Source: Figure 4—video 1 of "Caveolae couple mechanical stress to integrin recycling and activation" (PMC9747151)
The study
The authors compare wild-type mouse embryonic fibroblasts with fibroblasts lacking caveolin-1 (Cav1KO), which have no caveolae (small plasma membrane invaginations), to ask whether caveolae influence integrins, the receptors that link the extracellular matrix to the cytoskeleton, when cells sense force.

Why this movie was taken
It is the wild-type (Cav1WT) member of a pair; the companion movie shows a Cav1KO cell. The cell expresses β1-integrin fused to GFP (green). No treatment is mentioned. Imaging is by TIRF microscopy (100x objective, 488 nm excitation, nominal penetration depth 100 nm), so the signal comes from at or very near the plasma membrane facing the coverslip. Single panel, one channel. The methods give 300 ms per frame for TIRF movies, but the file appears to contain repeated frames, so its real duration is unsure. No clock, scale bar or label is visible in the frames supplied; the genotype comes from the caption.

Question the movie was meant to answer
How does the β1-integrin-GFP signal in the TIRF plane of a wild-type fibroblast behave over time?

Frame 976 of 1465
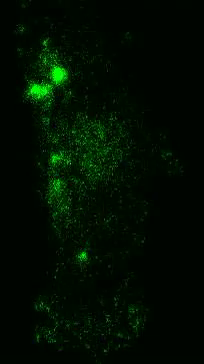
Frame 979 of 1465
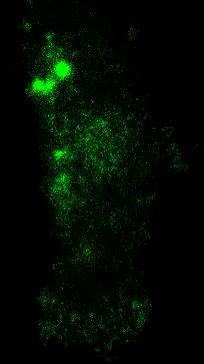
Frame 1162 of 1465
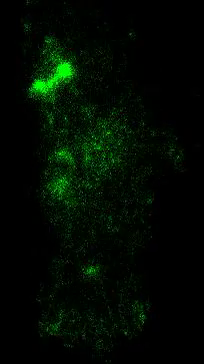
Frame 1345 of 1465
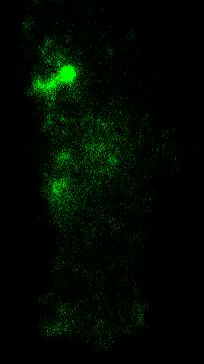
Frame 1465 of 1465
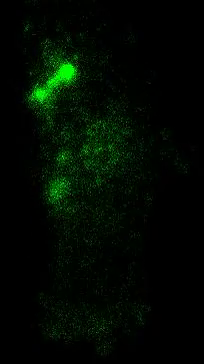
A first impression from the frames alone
Separate β1-integrin concentrations become one bent bridge and then a straight two-ended arm. Seen: the neighbour loses its round shape, a strand reaches the brightest spot (clear by 1130-1162), the bent bridge persists while the outer end weakens (1297-1345, 1423), and the arm is straight with a compact far end by 1465. Persistence of the bridge while an end spot dims argues against overlapping halos. Established knowledge: recycling endosomes that carry integrin can be tubular. Inference: a near-membrane tubule pivoting about one anchored end. A membrane ridge settling on the glass or a remodelled adhesion remain possible.

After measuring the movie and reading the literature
Three integrin spots line up into one arm
In one normal mouse fibroblast, three bright patches of an adhesion receptor shift until they blend into one bent arm, whose outer tip then fades and reappears nearby; the source paper shows most of this in a figure but describes it as stability.

The deciding question, whether the arm is one continuous strand or a row of abutting bodies, could not be settled. Three round spots and a bent strand each fit better in 4 of 8 windows after the joining, although three spots win in both earlier controls. Markers, photoactivation and a membrane dye do not exist in this one-channel film. Everything below is one event in one cell.

At the upper flank of this wild-type fibroblast sit three bright β1-integrin bodies, not a bright spot and one neighbour. For roughly the first half of the film they stay distinct. The outer two then approach, from about 15 to 10 pixels, and join by frames 880-955, before the stated start. The middle body next moves toward the brightest one (about 22 to 15 pixels) and the dark gap fills: gap brightness relative to its ends rises from about 0.3 to about 1.0 by frame 1135. The joining is seen; two end halos, a splice or global defocus do not account for it.

The second half of the claim fails. The arm does not go once from bent to straight: bend falls, rises and falls, and direction returns to its earlier value. A straight strand fits worse than three spots in 8 of 8 windows. The old tip fades between frames 1379 and 1433, and a spot lights a few pixels away between 1433 and 1460, while the middle of the arm stays bright.

I favour neighbouring integrin-rich patches or bodies abutting in a row, at about 45%, lowered because half the windows prefer a bent strand. A membrane fold is next (22%), then a continuous recycling tubule (15%) and adhesion remodelling (13%). Cause and identity are untested.

By eye, 1 of 5 other movies, the Cav1KO companion, has bodies that elongate, branch and separate; the four other wild-type films give no clear equivalent. My automatic screen failed its negative control and is not evidence.

The paper already shows most of the event. Figure 4—figure supplement 1B-B9 is the same cluster turned 90 degrees, frames 748-1170, with an arrow on the middle body. The legend cites it for "stability" and the text says "stable, largely immobile"; I found no mention of joining. What remains is a caution: this example of stability persists but rearranges in shape, which integrated density would miss. The figure clock (frame/30) also disagrees with 300 ms per frame, so rates should not be quoted.

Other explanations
Probabilities are my judgement.

1. Peripheral membrane fold or edge contact settling on the glass (about 22%). For: cell edge, broad shapes, diffuse tail below the arm, tip dims and relights as height changes would give; a bent band fits half the windows. Against: A stays compact. Untested: no membrane channel.

2. One continuous recycling-endosome tubule pivoting about A (about 15%; the pivoting part less). For: connection persists while the tip dims; bent strand preferred in 4 of 8 windows. Against: no steady rotation; tip reappears rather than swings; straight strand loses 8 of 8; strand about 11-13 px across (including background) against 6.4-8 px for most compact transient spots (9-11 px at 922 and 1255), so width argues only weakly. Untested: no endosome marker, photoactivation or FRAP of this structure.

3. Remodelling or merging adhesions (about 13%). For: β1 integrin marks adhesions, and small integrin structures can merge (αVβ5). Against: round, mobile and quickly changing. Untested: no paxillin or talin.

4. Pure artefact: halos, defocus, splice, display scaling (about 5%). Against: checks. For: clipping of A and JPEG/video processing hide the junction.

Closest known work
Nearest, opened: PMC9747151 (source), Fig 4-supp 1B: the same cell and cluster through frame 1170, read as stability. Left as new: only the explicit description of joining, and the later tip fade and relight, in 1 cell.

- PMC8353527 (opened): Rab11 tubules over 2 µm are mostly short-lived (6/325 last over 100 s in controls); the same machinery affects α5β1 recycling. Differs: no integrin bodies joining in TIRF.
- PMC10920918 (opened): small αVβ5 adhesions merge into larger networks. Differs: integrin, cell type, slower time scale.
- PMC5603536 (opened): TIRF of pHluorin-β1 showing adhesions and exocytosis near them. Differs: no joining in the passages read.
- PMC3206032 (abstract only): ventral actin waves with integrin engagement in MEFs. Context, not a match.

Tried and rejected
- Halo overlap of two end spots: rejected on the A-B line. On the A-C line the halo sum exceeds the signal (e.g. 299 against 205 at 1135), which goes against a true strand there, but it is inflated because C's far side includes B, so it is uninformative.
- Global defocus: unlikely, though one flank spot does broaden.
- Splice as cause: rejected for 979-1465.
- Repeated frames: none at the 3-frame sampling.
- Pivot: rejected.
- Three spots versus bent strand: undecided, 4 of 8 each.
- Automatic elongated-body screen: failed its negative control, 4/7.
- Tracker misplaces B after about 1300; its 171-178 deg angles not used.
- Connected length at threshold 110 breaks at 1045, so connection before about 1087 is marginal.
- Smallest-spot search includes noise hits; not used. No pixel size, so no micrometres.

